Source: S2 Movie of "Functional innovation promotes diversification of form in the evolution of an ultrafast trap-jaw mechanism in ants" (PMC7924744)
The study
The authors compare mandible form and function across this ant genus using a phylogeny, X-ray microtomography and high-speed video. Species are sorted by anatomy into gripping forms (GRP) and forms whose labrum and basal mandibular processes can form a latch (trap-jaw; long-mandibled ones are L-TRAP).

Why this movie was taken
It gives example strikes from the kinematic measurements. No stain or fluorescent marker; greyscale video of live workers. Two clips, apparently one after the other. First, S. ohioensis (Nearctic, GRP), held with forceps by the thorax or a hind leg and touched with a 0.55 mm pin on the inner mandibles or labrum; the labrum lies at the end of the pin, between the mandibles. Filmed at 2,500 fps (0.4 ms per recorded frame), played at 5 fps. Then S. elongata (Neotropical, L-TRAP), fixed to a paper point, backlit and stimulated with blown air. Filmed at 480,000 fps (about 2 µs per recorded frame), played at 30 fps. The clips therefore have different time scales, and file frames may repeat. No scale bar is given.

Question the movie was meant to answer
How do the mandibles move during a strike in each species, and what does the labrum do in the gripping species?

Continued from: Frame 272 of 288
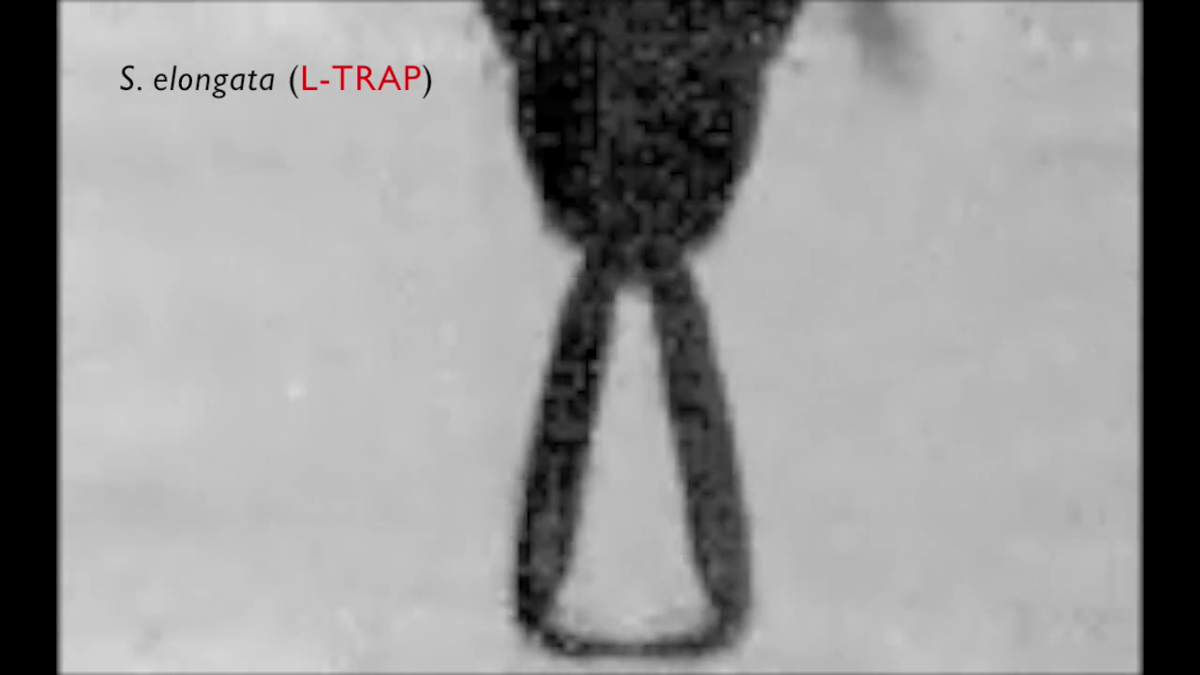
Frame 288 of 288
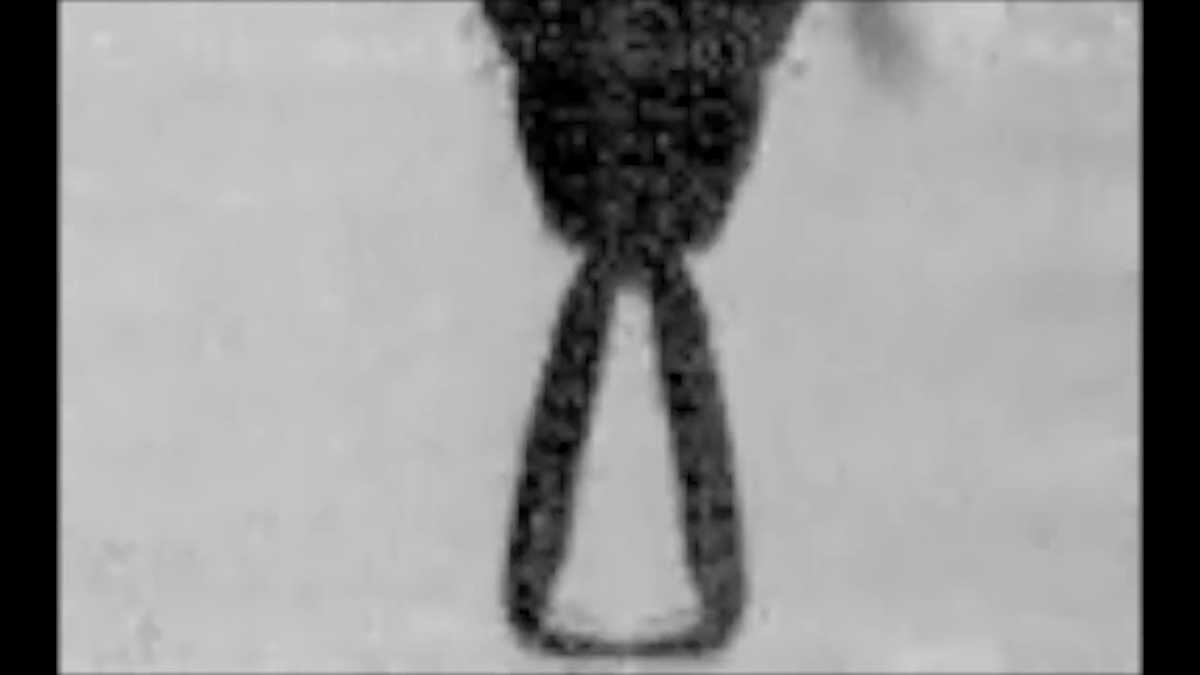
The trap-jaw ant's mandibles stay nearly closed with their inturned tips meeting, and only a faint residual motion is left. While the head stays still, both blades drift steadily towards the same side, by about 1.5° and 1°, with no reversal, so the gape between them hardly changes. This takes about 33 µs and carries on the slow creep of the one blade before it.

The drift is probably the last imbalance between the two sides' elastic tendons and cuticle relaxing, or the final part of a slow, heavily damped swing. Because the tips meet, one blade may now push or drag the other. It is too brief for a new motor command, though already tensed muscle could contribute.

The labrum shows no clear movement and nothing suggests relatching. The clip thus captures release, strike and damping, but not recocking, and the hidden latch surfaces leave the exact trigger step unresolved.

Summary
In both ants, closer muscles pull hinged mandibles shut. In *S. ohioensis*, a gripping ant, the muscles probably drive the bite directly. Its toothed jaws start widely spread, speed up gradually, slow as they reach the pin, and close in about 4 ms (2,500 fps recording). They then hold it for about 4 ms without rebounding or reopening. Its two-lobed labrum stays extended against the pin until the jaws are well on their way, then folds back.

*S. elongata*, a trap-jaw ant, starts with its long mandibles cocked to about 235–240°. In trap-jaw *Strumigenys*, the basal mandibular processes latch into the labrum [PMC8116322] while the muscles load elastic structures. Here the jaws creep, then gain speed almost until they meet, closing in about 42 µs (480,000 fps), so elastic recoil almost certainly powers them. They stop abruptly and, with no prey to absorb the energy, reopen to about 80°, then just over 50°, 33° and 25°, and nearly settle, tips meeting, about a quarter of a millisecond after release. Only a drift of 1–1.5° follows. Recocking is not recorded.

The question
The movie answers the movement question clearly for these two strikes. The gripping jaws close in milliseconds and hold (frames 1–126), whereas the trap-jaw mandibles close nearly 100-fold quicker and rebound (frames 128–288).

It answers much of the labrum question. In *S. ohioensis*, the labrum keeps its length while the blades start to close (to about frame 29), then shortens to roughly half and uncovers the motionless pin tip (by about frame 60). It withdraws after the jaws have begun to move, so it does not behave as a releasing latch. What folds it, and whether it is a touch sensor, is not shown. Muscle force, stored energy and the latch surfaces are also hidden, and one strike per species cannot show variation.

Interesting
1. The missed trap-jaw strike rings, with shrinking cycles of roughly 40–50 µs, lengthening to about 65 µs at the end. The first closure reverses abruptly, as in a collision or at a stop, whereas later turnarounds are gentler. Hinge, tendon and tensed muscle may act as a damped spring that protects the jaws. The ringing is clear, but its cause and benefit are uncertain. Compare strikes with and without prey, and move jaws of fresh dead ants to measure stiffness and damping.

2. The paired trap-jaw mandibles stay within about 3° of each other through the powered strike but fall out of step in the rebound, when one swings far wider. One shared release may time both sides, with nothing tying them together afterwards. In the gripping bite, one blade leads from the start. The pattern is fairly certain, though viewing angle may exaggerate the mismatch. Film repeated strikes from two angles, testing whether the same side always leads.

3. The labrum visibly withdraws in the gripping ant but not in the trap-jaw ant, where its tip keeps its place until the mandible bases hide it and shows there again when they part. A small tilt toward or away from the camera may be enough to free the latch. Confidence is moderate for the gripping ant and low for the trap-jaw. Film the labrum from the side, or scan ants fixed in cocked and released states.

